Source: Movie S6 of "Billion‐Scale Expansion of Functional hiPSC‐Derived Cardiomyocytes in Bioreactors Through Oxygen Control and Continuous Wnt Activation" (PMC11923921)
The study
The authors differentiate human induced pluripotent stem cells into cardiomyocytes (hiPSC-CM), put them as single cells into stirred-tank bioreactors, where they are cultured as 3D aggregates, and test how the Wnt pathway activator CHIR99021, the dissolved oxygen level and the vessel size affect the culture.

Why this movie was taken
It belongs to the scale-up from a 0.2 L to a 2 L single-use bioreactor. It shows hiPSC-CM aggregates after 11 days in the 2 L vessel, with 2 µM CHIR99021 (added after 24 h, then perfused from day 2) and oxygen controlled at 10% O2 from day 2. Single panel, greyscale, apparently transmitted light with no fluorescent marker. The large dark textured bodies are the cell aggregates; the small round objects between them are not identified. Scale bar 200 µm. Frame interval and real duration are not stated, and no clock is printed. The identification rests on the file caption; nothing in the frames names the condition.

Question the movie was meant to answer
What do the aggregates look like, and how do they behave, at the end of culture in the 2 L bioreactor?

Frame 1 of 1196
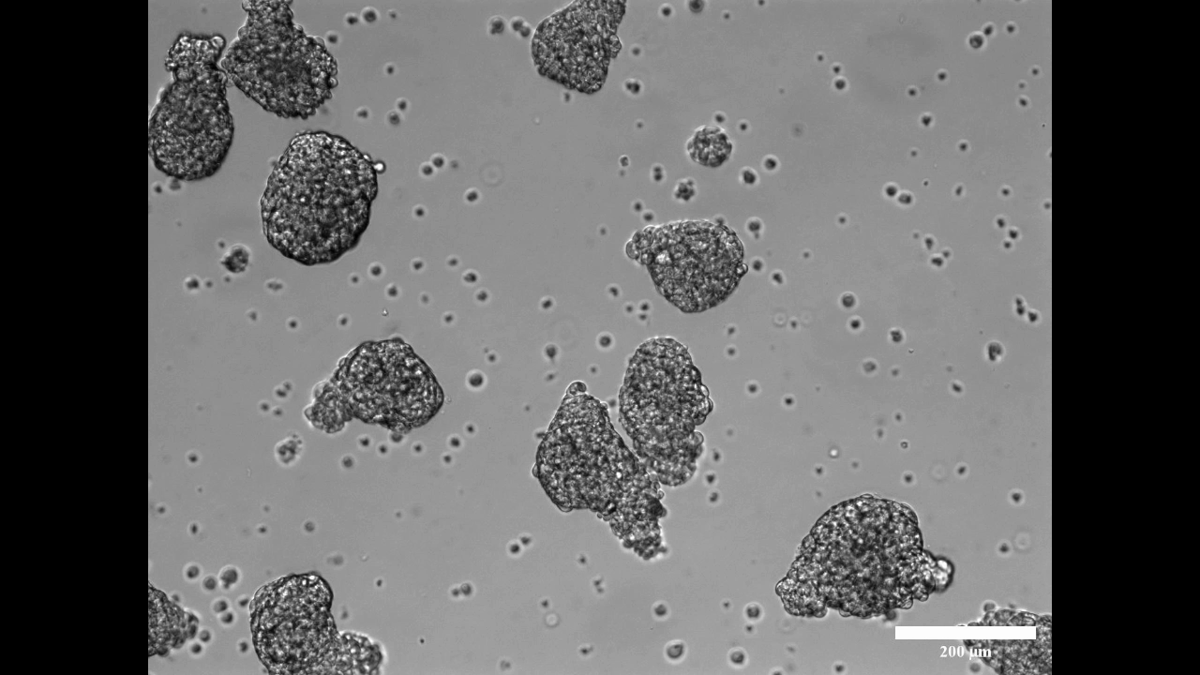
After 11 days in the 2 L vessel, the hiPSC-derived cardiomyocytes have joined into compact 3D tissues, most about 130-200 µm across, with a few clusters of 60 µm or less. Such aggregates form when single cells collide in the stirred medium and adhere, typically through N-cadherin. Known cardiomyocyte physiology adds that gap junctions couple the cells, so an action potential spreads through the aggregate, calcium enters and is released from internal stores, and the sarcomeres shorten together. CHIR99021 inhibits GSK3, stabilising β-catenin and pushing cardiomyocytes back toward division. Because proliferating cardiomyocytes often loosen their sarcomeres, one question is whether these aggregates still contract.

A single frame cannot show beating, but the tissue looks cohesive: the rounder aggregates have continuous, fairly smooth borders and no conspicuously dark core, although transmitted light cannot exclude internal death. Others are pear-shaped, lobed or touching, with looser, knobbly cells at one end, which suggests incomplete fusion of smaller aggregates, though uneven growth or shear damage could give similar shapes. The many round bodies between them, roughly 10-25 µm, are probably single cells that were shed or never incorporated; whether they are alive cannot be judged here.

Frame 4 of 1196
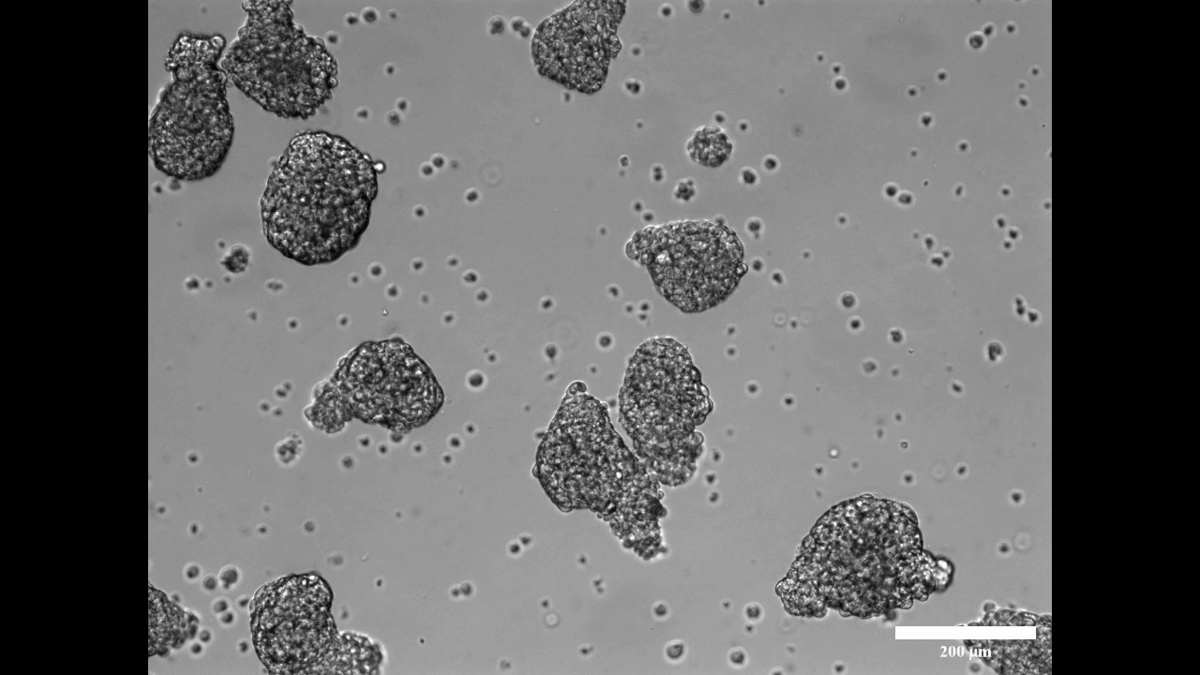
No aggregate visibly contracts over these first frames: borders, lobes and internal texture stay in place, and the cells scattered around them do not shift. That says little about the cardiomyocytes, because the recorded picture is renewed only about every fourth frame and this interval holds essentially one moment. The tissue could be relaxed between beats, caught at any phase of a slow one, or not beating.

If the movie plays at ordinary video rate, which is not stated, three frames would cover about a tenth of a second. Spontaneously beating hiPSC-CM usually pause for longer than that between contractions, while calcium is pumped back into the sarcoplasmic reticulum and pacemaking currents bring the membrane back to threshold. The free cells will be useful as references later: if an aggregate's edge moves while they do not, sarcomere shortening becomes a better explanation than flow or a stage shift.

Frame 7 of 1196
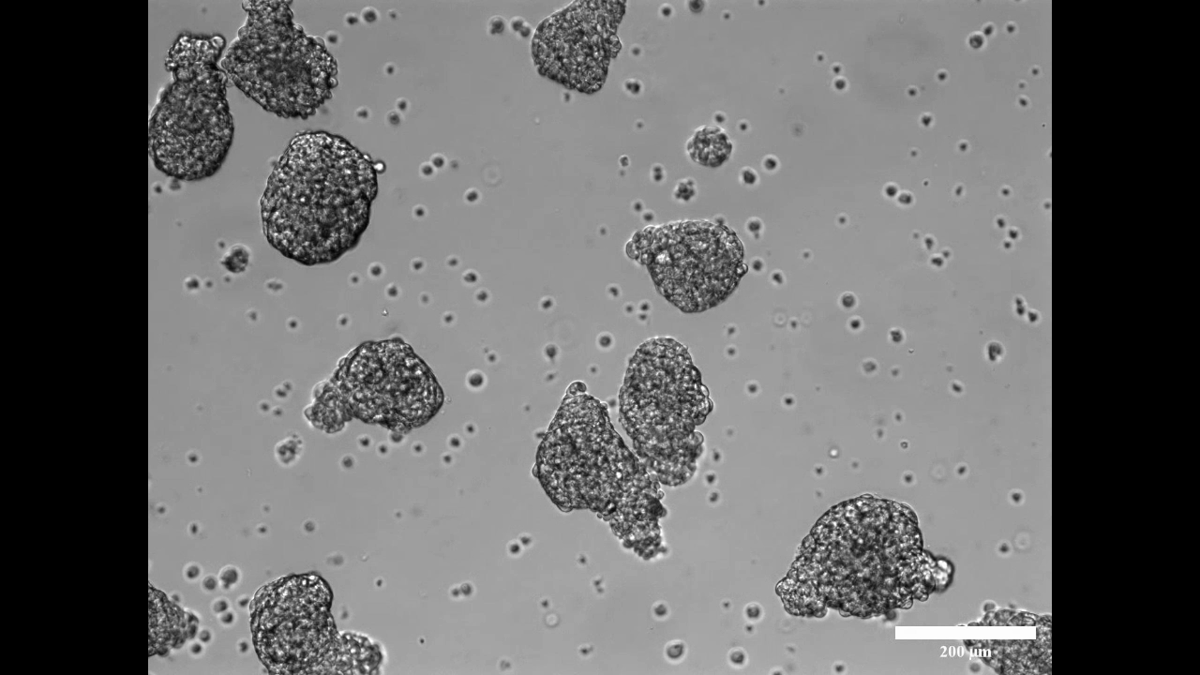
The aggregates still show no contraction. The rounded tissue near the touching pair keeps its outline and internal texture, and the small bright cell or bleb at its margin, which a twitch would probably displace, stays where it was. No other aggregate visibly shortens either, and the free cells around them remain in place.

The cardiomyocytes therefore remain mechanically quiet over this interval, at least at this resolution. That still fits a diastolic pause, in which cytosolic calcium is low and troponin-tropomyosin blocks most cross-bridge formation. It would equally fit tissue that is not beating at all, whether because its sarcomeres are loosened under CHIR99021 or because it has cooled outside the bioreactor. Only six frame intervals have passed since the start, so nothing yet favours one explanation over another.

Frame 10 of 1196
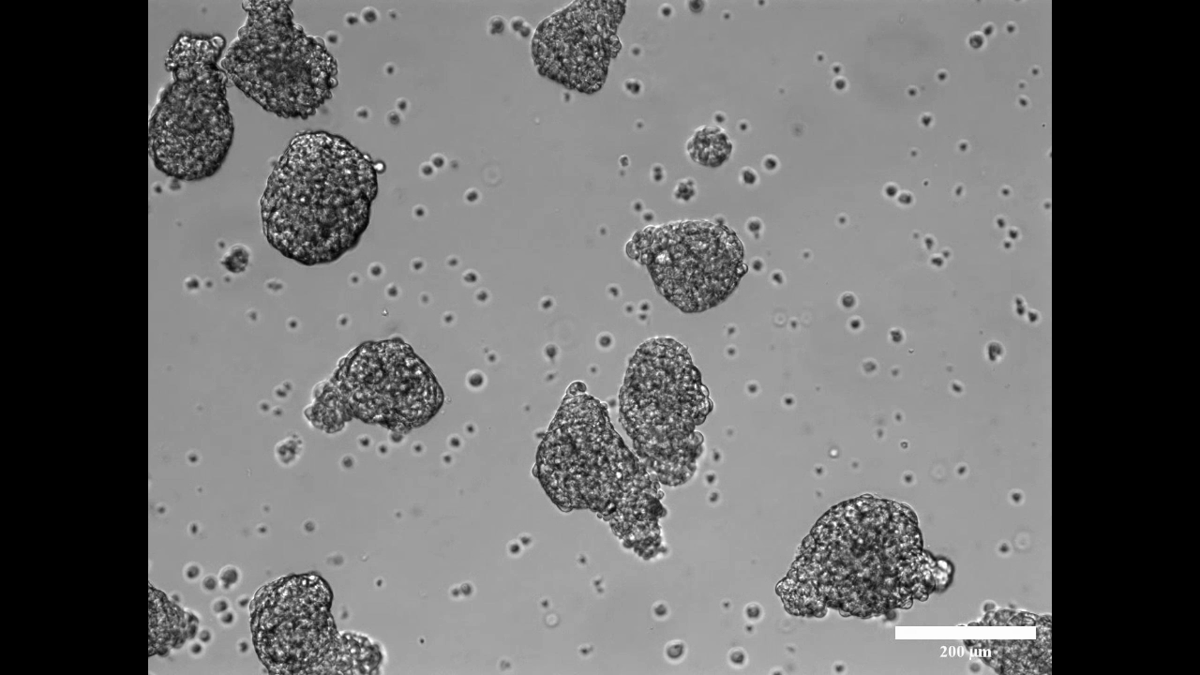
The cardiomyocytes show no visible contraction yet. In the aggregate with a small knobbly lobe, neither the main body nor the lobe shortens, and the neck between them, where a contraction of the larger mass should tug, stays in place. The nearby cluster and the free cells do not move either.

This stillness carries almost no weight. The picture is renewed only about every fourth frame, so the movie so far holds just a few distinct moments, perhaps a third of a second in all if playback is at ordinary video rate. Separate aggregates have no gap junctions between them, so each would normally follow its own pacemaker cells and beat out of step with the others. With many aggregates in view, even slow beating should therefore show up as one tissue moving while its neighbours rest, which is a more useful test than waiting for the whole field to twitch.

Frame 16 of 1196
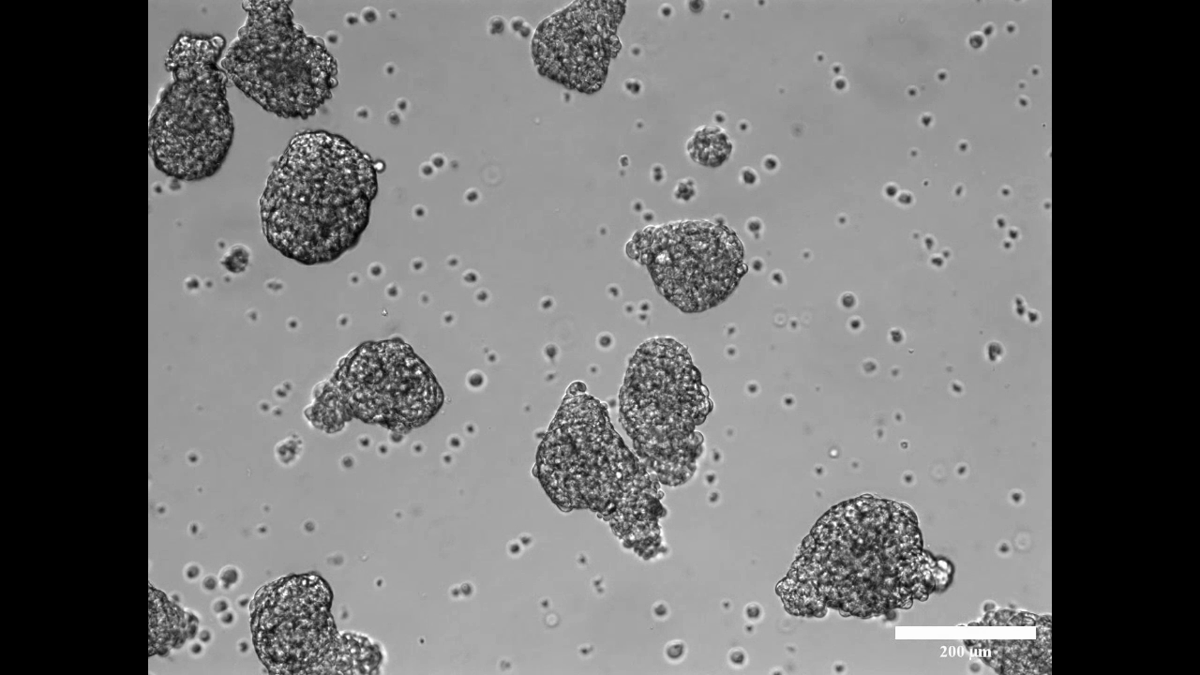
The rounded aggregate with the small bright cell or bleb on its margin has probably begun to contract. From about frame 10 its tissue moves in one direction, roughly 0.5 µm by frame 11 and 0.8 µm by frame 15, while a faint line across its middle darkens into a fold. Free cells elsewhere and the aggregate with the knobbly lobe stay put, which argues against flow or a stage shift. The field also brightens slightly, which changes contrast but does not displace tissue.

A smooth, growing displacement confined to one aggregate is what coupled cardiomyocytes would produce as an action potential spreads, calcium rises and sarcomeres shorten. The fold may mark where regions shorten unequally and buckle. Rocking is not yet excluded; a beat should rise to a peak within a second or so and then relax.

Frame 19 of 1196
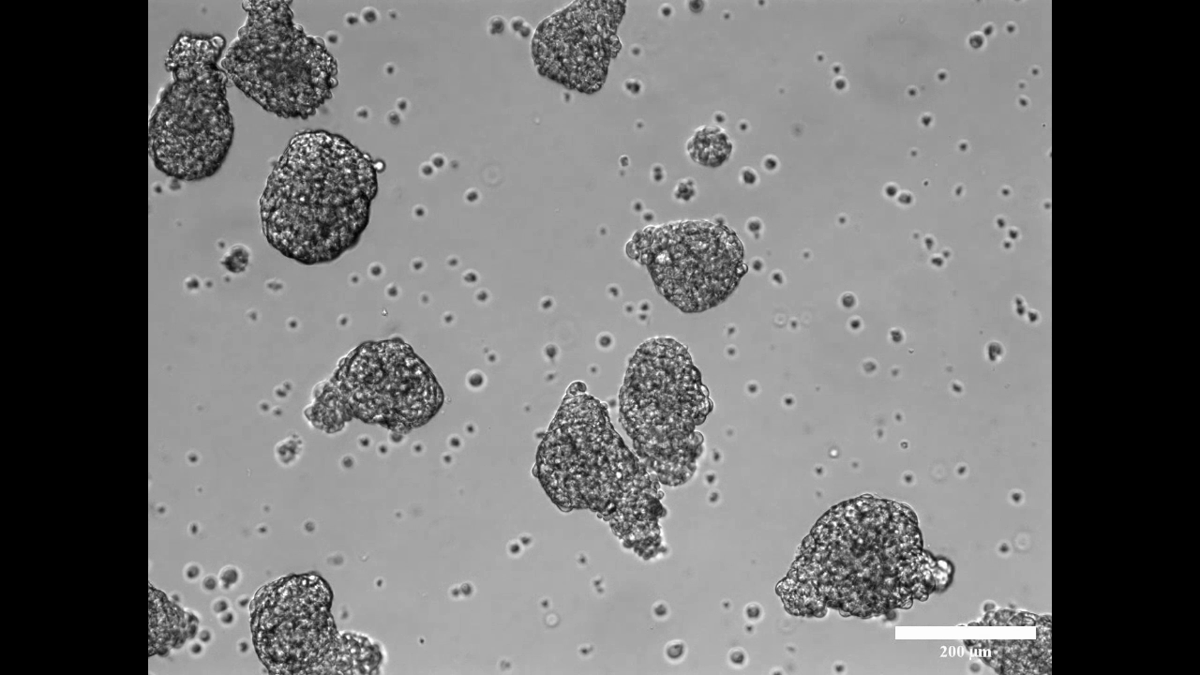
The rounded aggregate keeps contracting. Its tissue has moved about 1.1 µm by frame 19, up from 0.8 µm three frames earlier, in the same direction, and its border and attached cell or bleb are carried along. The fold across its middle stays deepened. Continued movement without reversal fits the rising phase of a twitch, in which calcium is still high and cross-bridges are still recruiting; it would be too early for relaxation.

The aggregate with the knobbly lobe holds its outer border, neck and lobe to within 0.1 µm, and the loose cells around it stay put. One tissue shortening while its neighbours rest is what separate pacemakers should produce. Only the return to the starting shape will separate a beat from a slow tilt.

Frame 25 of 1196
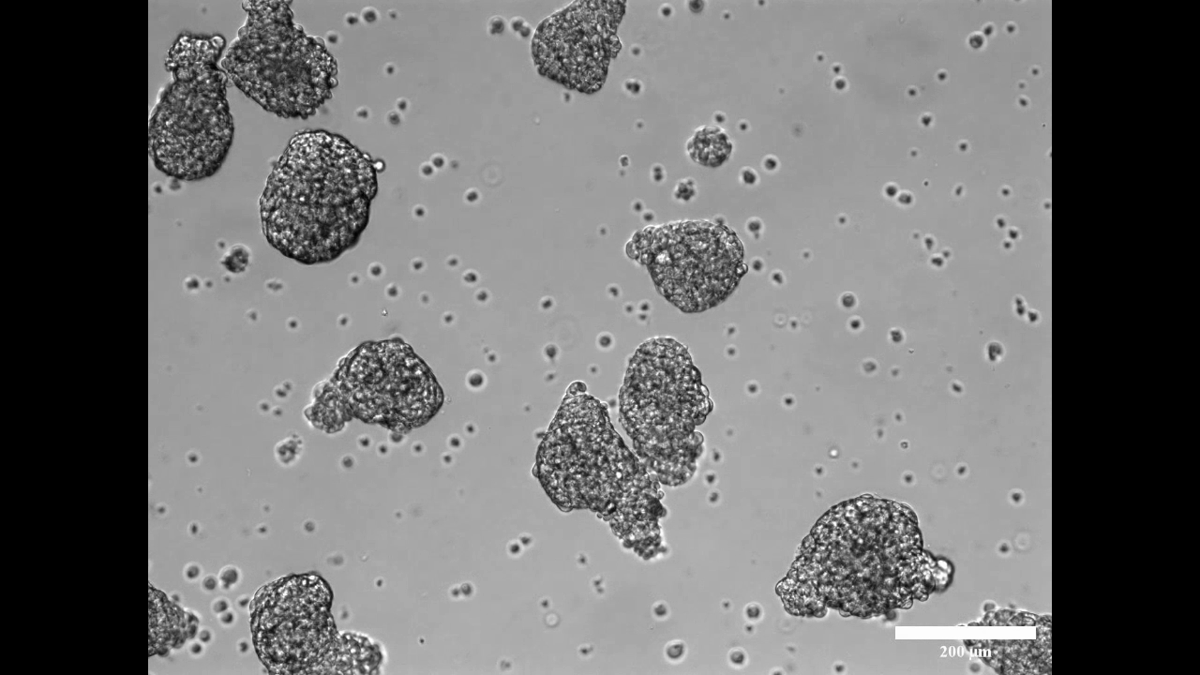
Contraction in the rounded aggregate slows as it nears its limit. The tissue has moved about 1.4 µm by frame 25, with the border and attached cell or bleb displaced together and the transverse fold still present. A decelerating rise is expected as cross-bridge force comes into balance with the stiffness of the tissue. At ordinary video rate the rise has so far lasted about half a second, slow for one twitch but possible in a cool, immature or weakly coupled tissue.

The aggregate with the knobbly lobe remains at rest: main body, neck and lobe hold their positions through frame 25. Free cells elsewhere also stay in place, so the displacement belongs to the rounded aggregate and not to flow. The other large aggregates give no sign of firing with it, as expected without gap junctions between them.

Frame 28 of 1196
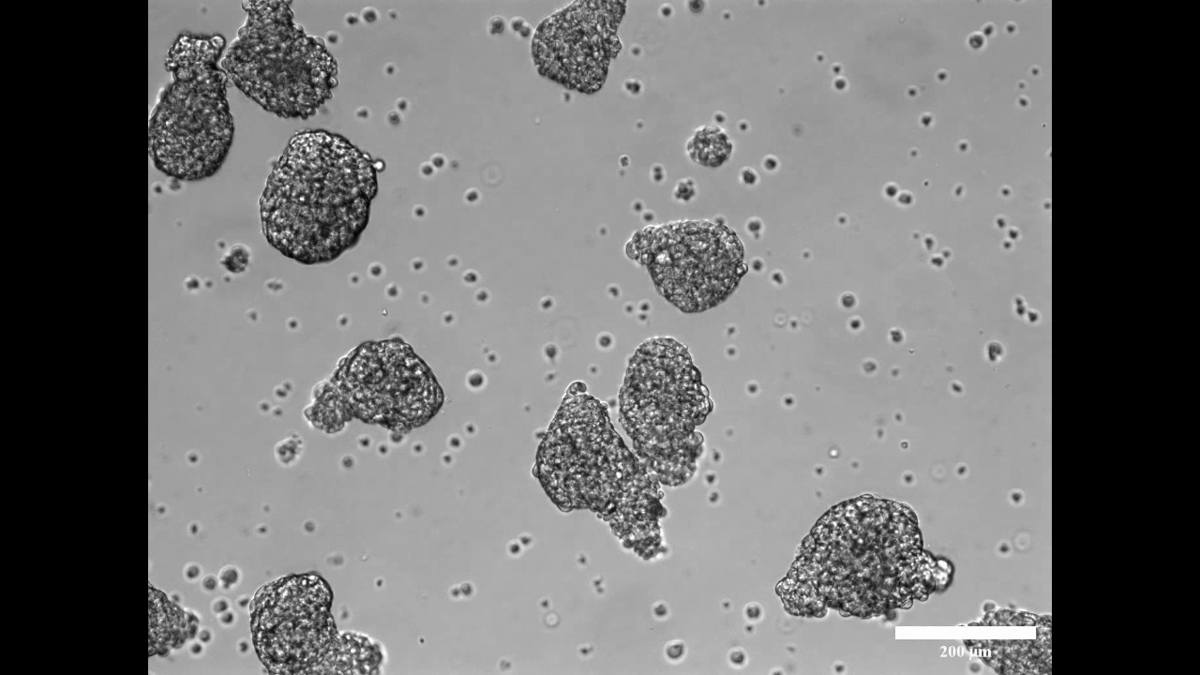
The rounded aggregate is close to full contraction. Its tissue moves only another 0.1 µm or so between frames 25 and 28, reaching about 1.5 µm, so shortening is levelling off. The fold across its middle persists, and the border and attached cell or bleb have moved with the tissue. A plateau like this is expected when cytosolic calcium has peaked and cross-bridge attachment and detachment are nearly balanced; relaxation should follow as calcium returns to the sarcoplasmic reticulum.

The aggregate with the knobbly lobe keeps the spacing of its main body, neck and lobe, and the nearby cluster and free cells barely move. Activity therefore remains confined to one tissue. Much of the displacement is a bodily shift, as when a contracting aggregate pushes against the surface it rests on, so a passive nudge is not excluded until the tissue returns.

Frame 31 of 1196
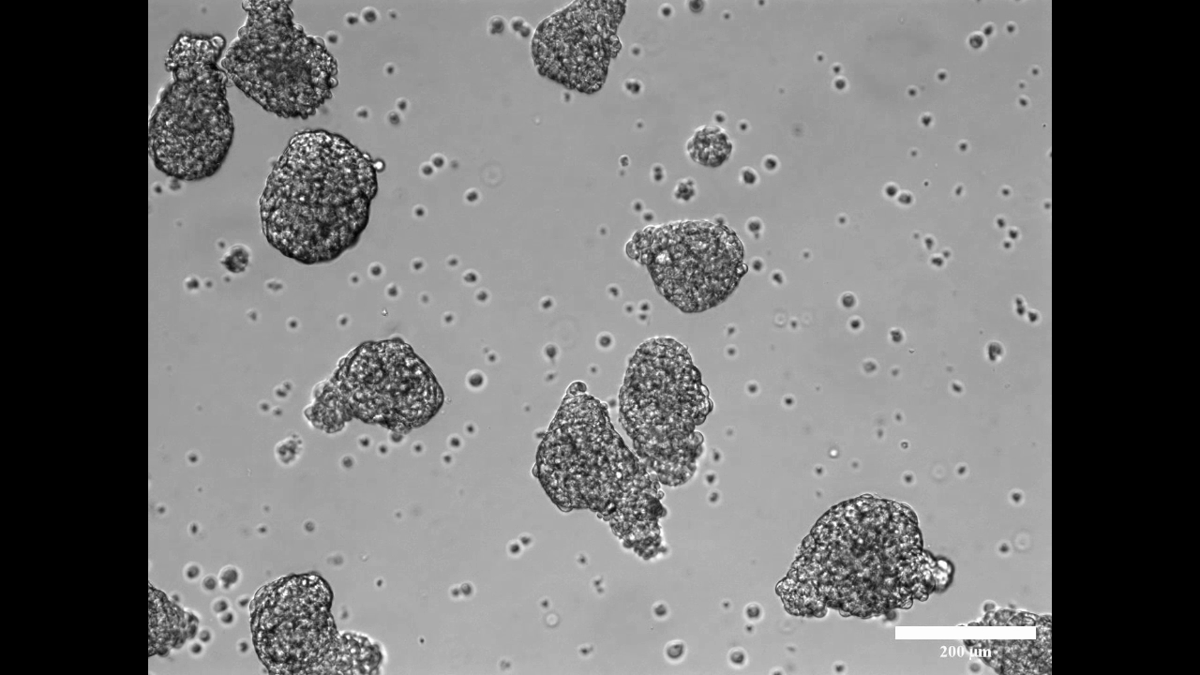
The rounded aggregate reaches the peak of its contraction at about frame 31, with its tissue displaced about 1.6 µm and some edges about 2 µm. Movement has all but stopped, so force from attached cross-bridges now roughly balances the resistance of the tissue. The rise took about 25 frames.

The broad, dome-shaped aggregate stays mechanically quiet. It keeps its outer border, and the bright, swollen cells or blebs bulging from its side hold their distance from the main mass. These protrusions look only loosely integrated, so a contraction beneath should carry them along, and their stillness argues against even a modest local twitch. Nearby free cells also keep their spacing, so medium flow is not moving this tissue. One aggregate contracted beside another at rest suggests that each follows its own pacemaker.

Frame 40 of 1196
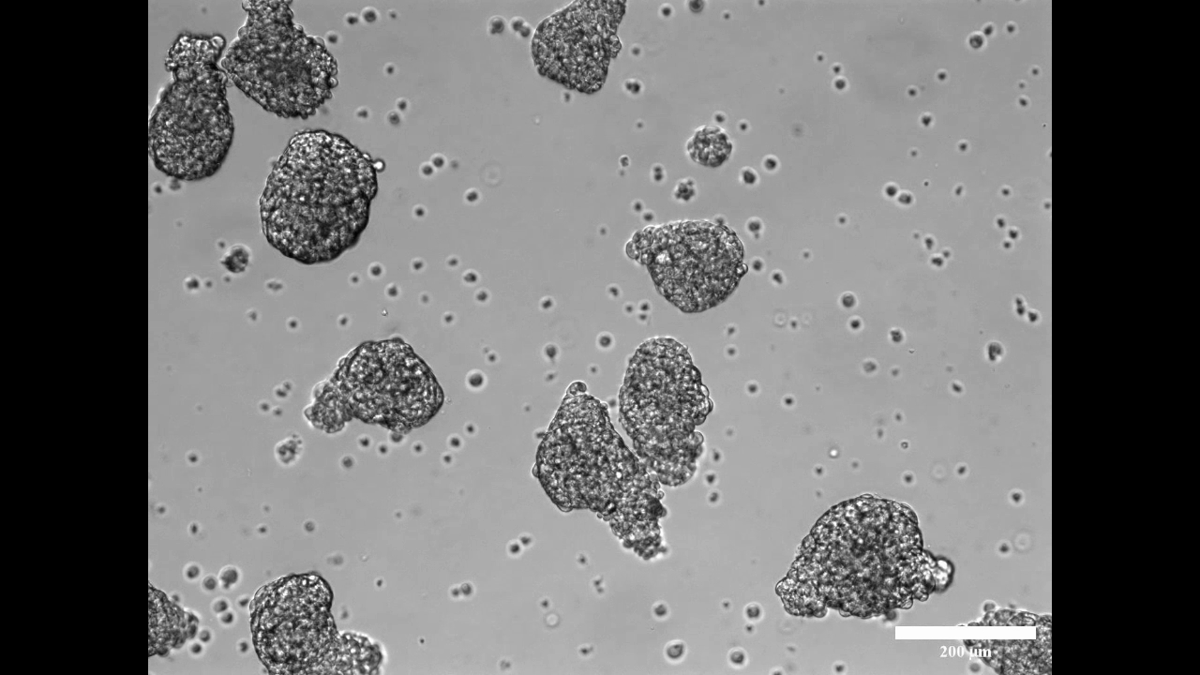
The rounded aggregate holds its contraction and then just begins to relax. Its displacement stays at about 1.6 µm to frame 35 and has eased slightly by about frame 40, with the transverse fold still clear. A plateau followed by the first return is what falling cytosolic calcium would produce as it is pumped back into the sarcoplasmic reticulum and cross-bridges detach. A one-way tilt or slow settling would not be expected to reverse.

The touching pair is still at rest. Shortening in either partner should widen or shift the narrow cleft between them, yet the cleft, the oval partner's outline and the loose cells at the pair's lower end keep their positions. Free cells elsewhere hold their spacing, so flow is negligible. The absence of a beat in the pair over roughly a second means only that its cycle is longer than this.

